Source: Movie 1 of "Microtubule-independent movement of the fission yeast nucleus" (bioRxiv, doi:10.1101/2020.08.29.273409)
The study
The authors film living fission yeast (Schizosaccharomyces pombe) during interphase growth and use drugs and mutants to ask what influences the position of the nucleus in the cell.

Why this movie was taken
It compares wild-type cells with and without microtubules. Left column (+DMSO): two solvent-control cells. Right column (+MBC): two cells in MBC, a drug that depolymerizes microtubules, added 15 min before imaging. Cells growing at only one tip were chosen for analysis. All express CRIB-3mCitrine, which binds active Cdc42 and marks growing cell tips and, during division, the septum; it also labels the nucleus, an artefact used here to follow it. Contrast appears inverted, so darker means more signal. Microtubules are not labelled. Frames are maximum projections of Z-sections 0.6 µm apart, one every 5 min at 25°C; the longest sequence lasts 230 min and the sequences differ in length. Images were registered and most movies rotated for display. No clock or scale bar is visible in the frames supplied.

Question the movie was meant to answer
How does the position of the nucleus behave over time in growing cells with and without microtubules?

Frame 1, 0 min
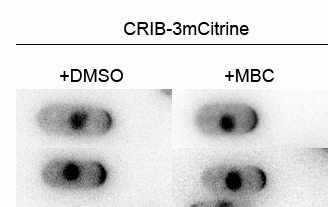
Fission yeast are walled rods that lengthen at their tips, where active Cdc42 directs actin-based secretion and wall building. The nucleus normally sits near mid-cell, and its position helps set the division plane. In earlier work, interphase microtubule bundles attached to the nuclear envelope were found to grow toward both ends and push against them, and the balance of pushes centres the nucleus. One-tip growth tests this: each increment of new cell shifts the cell's midpoint toward the growing tip by half that amount, so a nucleus that stays centred must keep moving. MBC asks whether it can do so without microtubule pushing, or whether it lags or drifts.

All four cells are in a single-nucleus, one-tip polarized state, each with a CRIB cap at one end only, no detectable cap at the other, and no septum. The MBC-treated cells have comparable caps, so Cdc42 polarity is in place after about 15 min in drug; microtubule loss itself cannot be seen here. Every nucleus lies close to the middle of its cell's length, slightly toward the growing tip in the upper control and slightly away from it in the lower one. The two conditions therefore start alike, and growth has yet to show whether they diverge.

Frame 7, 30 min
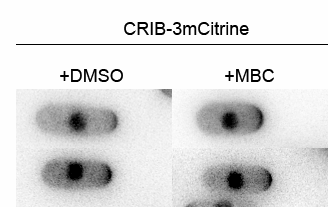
The cells are extending only at their CRIB-marked tips, and the two control nuclei become better centred by different routes. Each control lengthens by about a tenth. In the upper one, the nucleus, at first slightly tipward, barely moves while growth brings the midpoint to it. In the lower one, the nucleus starts slightly to the rear, then moves toward the growing tip, mostly after 15 min, by a little more than the midpoint shifts. Position correction by microtubule pushing could explain both, though in the upper cell simply staying put would look the same.

The MBC-treated cells also elongate, by about 6–8%, so Cdc42-directed growth continues in the drug. Their nuclei differ. The upper one shifts slightly tipward and stays near the middle. The lower one hardly changes its distance from the old end, so growth alone leaves it about 3% of the cell's length behind the midpoint, no more than the lower control's own offset. Half of such modest growth moves the midpoint very little, so this interval does not yet show whether centring needs microtubules. No cell has gained a second cap or a septum.

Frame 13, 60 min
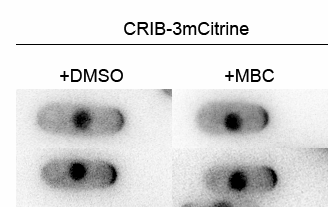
The nuclei keep close to the moving midpoint in both conditions, so loss of microtubule pushing has not stopped forward nuclear movement. All four cells extend about 5–8% at their single CRIB-marked tips. In the upper MBC cell the nucleus advances by about half the new length, just enough to stay centred. The lower one also advances, but stays about 3–4% of the cell's length behind the midpoint, with no progressive lag.

The controls move less steadily. Both nuclei stall until about 45 min and fall slightly rearward of centre, then move tipward and largely recover by 60 min. This fits microtubules pushing alternately from the two ends, known to make the nucleus oscillate about the centre [PMC6829894]. The advance in MBC needs another source. Interphase actin cables, which the formin For3 nucleates at cell tips [PMC2605553], are a candidate; passive carriage by growing cytoplasm or residual microtubules are others, and these frames cannot separate them.

The upper MBC nucleus lies off the long axis, but it did so at the start and the lower control nucleus does too, so this is no sign of microtubule loss. The lower MBC cell's CRIB cap dims sharply at 40 min and recovers by 55 min, probably one of the Cdc42 fluctuations known in one-tip-growing cells [PMC7464287], though a focus change is possible. No second cap or septum appears.

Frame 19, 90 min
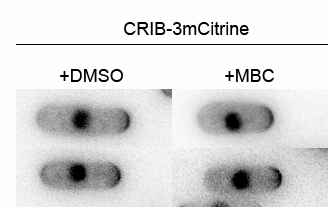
Average nuclear position differs as much within each condition as between them, but the control nuclei move back and forth more. All four cells extend another 5–8% from their single CRIB-marked tips, with no second cap or septum.

In the upper MBC cell the nucleus stays at about the same distance from the non-growing end while the midpoint moves on, leaving it about 3–4% of the cell's length rearward. This weakens the earlier impression of steady tracking. In the lower MBC cell, however, the nucleus advances, mainly after 75 min, and closes part of its deficit. Tipward movement can therefore still occur in MBC, through one of the routes already raised.

The control nuclei fluctuate. The upper one follows the midpoint until 85 min, then steps back; the lower one falls behind until 85 min, then recovers slightly. Individual steps are small, but over the first 90 min the controls' position relative to the midpoint typically changes by about 2% of cell length per 5 min, against about 1–1.5% in MBC. Measuring error should be similar in all four cells, so the extra motion probably reflects shifting microtubule pushes. Sideways offset does not separate the conditions: the upper MBC and lower control nuclei both lie off the long axis.

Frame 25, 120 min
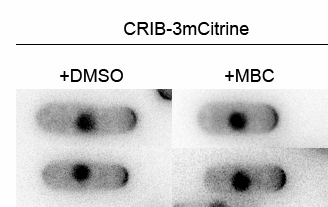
Within each condition, one nucleus recentres while the other falls behind, so a growing cell does not simply centre with microtubules and lag without them. At the CRIB-capped tip the controls lengthen about 6–8% and the MBC-treated cells about 5%, with no second cap or septum.

The control nuclei move in steps. The upper one makes its clearest advance between 110 and 115 min, nearly regaining the midpoint. The lower one reaches mid-cell by 105 min, drops back by 5–6% of the cell's length within 5 min, then only partly recovers. Unequal microtubule pushes probably drive such reversals, although microtubules are unseen.

In MBC, the upper nucleus advances gradually, with a further step at the end, and nearly reaches the midpoint. The lower one keeps a nearly fixed distance from the old end, so growth alone leaves it rearward. Neither MBC nucleus makes a reversal as large as the controls'. Less active repositioning in the drug could explain that calm, while the upper cell shows that forward movement remains possible.

Both control nuclei now sit off-axis, as does the upper MBC nucleus, so sideways position still does not report microtubule loss. The lower MBC cell's CRIB cap dims again around 100 min and recovers, without a matching step of its nucleus.

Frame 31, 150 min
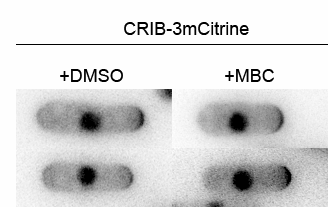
For the first time the conditions separate: both control nuclei are now at mid-cell, while both nuclei in MBC sit behind it. All four cells grow another 5–7% at their single CRIB-marked tips, with no second cap or septum, so the difference does not come from stalled growth.

The upper control nucleus advances with the midpoint. The lower one, previously rearward and off-axis, moves tipward in small steps by more than twice the midpoint's shift, erasing its deficit and returning near the axis. Passive carriage by growth would not readily close such a gap; microtubule pushing against the nearer end probably does.

In MBC, the upper nucleus holds its distance from the old end and loses the centring it had at 120 min. The lower one advances slightly, roughly keeping its deficit. Without microtubules, correction thus looks weaker, though two cells per condition and earlier recoveries in MBC urge caution. The lower control's cap fades by 150 min, perhaps a Cdc42 fluctuation or a focus change.

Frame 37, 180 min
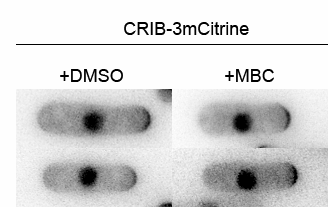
Both nuclei in MBC advance with growth, so forward movement persists without drug-sensitive microtubules, and the clean separation I saw at 150 min has not held. The MBC-treated cells lengthen about 6–8%. The upper nucleus moves smoothly by about half the added length, keeping a small rearward deficit. The lower one gains most in a single step between 155 and 160 min, larger than growth predicts in that time, then holds, ending with a somewhat smaller deficit. That step is hard to explain by smooth sharing of new volume between the two sides of the nucleus, and suggests a force on the nucleus, from actin or, less likely, residual microtubules.

The controls again move in steps. The upper nucleus stalls until 165 min, then jumps tipward by 170 min and regains mid-cell. The lower one drops back by 155 min, recovers by 165 min, drops again at 170 min and is near mid-cell at 175 min, when its sequence ends; the image is then held. Such reversals, larger than those in MBC, fit uneven microtubule pushing.

The lower control's CRIB cap remains weak and the cell extends at about half its earlier rate, only some 3% in 25 min, suggesting reduced polarized growth. In other work fission yeast growth slows or stops at mitosis [PMC8221806], so this cell may be nearing division, but no divided nucleus or septum appears. No cell has a distinct second growing cap.

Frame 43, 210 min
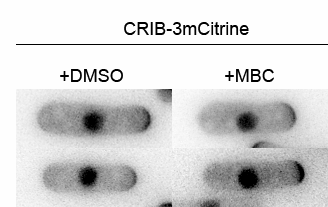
Without drug-sensitive microtubules, the two nuclei in MBC respond differently to similar growth. Both cells lengthen about 6–7% at their single CRIB-marked tips. The upper nucleus advances gradually, with its clearest gain at 200–205 min, and nearly regains the midpoint; its sequence then ends, and the 210 min image is held. The lower one hardly changes its distance from the old end, so its rearward deficit widens again to 5–6% of the cell's length. Equal sharing of new volume between the two sides of the nucleus therefore does not describe both cells. A force that acts on the nucleus intermittently, such as one from actin cables, would fit better, but nothing here reports actin.

Both control sequences had already ended, at 175 and 180 min, so their stillness says nothing about centring.

In the upper MBC cell, the CRIB cap and nuclear signal both weaken from about 195 min. Bleaching or focus could explain this, and so could loss of tip Cdc42 activity as interphase ends. Growth continues to the last image, and no septum or divided nucleus shows cell-cycle progression.

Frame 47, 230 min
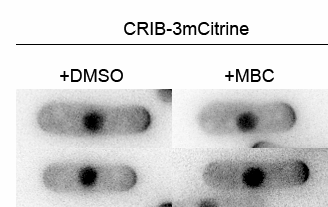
The last growing cell, the lower one in MBC, advances its nucleus toward the growing tip without drug-sensitive microtubules, recovering about half its rearward deficit. The cell lengthens by about 4–5% at its single CRIB-marked tip, but the nucleus barely moves until 225 min, then shifts by 4–5% of the cell's length by 230 min. That exceeds the midpoint's shift, so evenly shared growth cannot explain it; a tipward pull or push from actin might, or less likely residual microtubules. With no later frame, I cannot tell whether this is lasting recentring. The larger-looking nucleus at the end is too isolated to interpret.

Such a large step is exceptional in MBC. Over the whole recordings, position relative to the midpoint typically changes by about 2% of cell length per 5 min in the controls and about 1% in MBC, so frequent back-and-forth movement, rather than any single step, is what probably reports microtubule pushing.

The other three sequences are held images. Across these four cells, nuclei stay near the moving midpoint with or without the drug, so microtubules jostle and may refine nuclear position, but another process carries the nucleus forward. Growth alone is unlikely to be that process: in MBC-treated cells lacking the actin-cable formin For3, filmed in the same study, the tip extends while the nucleus hardly moves. No septum appears.

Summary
Fission yeast lengthen where active Cdc42 directs wall building, so one-tip growth carries the cell's midpoint toward that tip. In earlier work, microtubules attached to the nucleus pushed against the cell ends and kept it centred [PMC6829894]. Here, all four cells keep one growing CRIB cap and show no septum. The controls lengthen by about 45–50% before their sequences end at 180 min (upper) and 175 min (lower); the MBC-treated cells grow about 50–60% by 205 min (upper) and 230 min (lower).

The control nuclei start offset, one tipward and one rearward. Growth brings the midpoint to the first by 30 min, while the second moves tipward. Both later jump back and forth around or just behind mid-cell, with a marked drop in the lower cell at 110 min and both at mid-cell at 150 min. The MBC nuclei start central and advance more quietly, by roughly 0.4 of the added length. The upper one slips a few percent of cell length behind, then nearly recentres by 205 min; the lower one trails by 3–6% for most of the film and recovers about half its deficit at 230 min.

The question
The movie shows that nuclei advance toward the growing tip and stay close to the moving midpoint with or without drug-sensitive microtubules: 0, 60 and 120 min show this for all four cells, 175–180 min for the ends of the controls, and 205 and 230 min for the MBC cells. No nucleus is left at its starting distance from the old end. Microtubule pushing is therefore not required for this forward movement, unless enough microtubules survive MBC. What does change is steadiness: position relative to the midpoint typically varies by about 2% of cell length per 5 min in controls and about 1% in MBC, as expected if microtubules jostle the nucleus.

This movie cannot name the other process, but companion movies narrow it. In MBC-treated cells lacking For3, which nucleates interphase actin cables [PMC2605553], or lacking the VAP proteins Scs2 and Scs22, the tips extend while the nuclei scarcely move (Movies 2 and 7). Growth, cytoplasmic carriage or drug-resistant microtubules therefore do not suffice, and an actin-cable-dependent process that also needs VAPs is the best candidate. Whether microtubules also improve average centring remains unclear from two cells per condition: the separation at 150 min did not last, and no large offset was tested here.

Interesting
1. Control nuclei wobble about twice as much between frames as MBC nuclei, and the same contrast appears in the mutants of Movies 2 and 7. Microtubules may thus supply frequent two-way pushes while a second system supplies slow tipward drift. Confidence is fairly high for the difference and moderate for the cause. Faster imaging with labelled tubulin and nuclear envelope would test whether each reversal follows a microtubule contacting a cell end.

2. The microtubule-independent movement may be tip-directed rather than centring. In Movie 4, with MBC, a nucleus displaced toward the growing tip keeps advancing with it and is not returned to the middle, while one displaced to the rear stays there. The MBC nuclei here may look centred because they began central and advanced at roughly 0.4 of the tip's speed. The lower one's late jump, farther than growth predicts, would fit an intermittent pull. Confidence is moderate for direction and low for the jump's cause. Labelled actin cables, with and without latrunculin, would test it.

3. The lower control's CRIB cap weakens from about 150 min while its growth falls to about half its earlier rate, and the upper MBC cell's cap fades just before its own sequence ends. Both may be nearing division, since growth slows or stops at mitosis [PMC8221806]. By contrast, the lower MBC cap dims and recovers around 40 and 100 min, more like a Cdc42 fluctuation [PMC7464287]. Bleaching or focus could contribute. Confidence is low. A focus-independent membrane reference, a mitotic marker and longer filming would separate these.

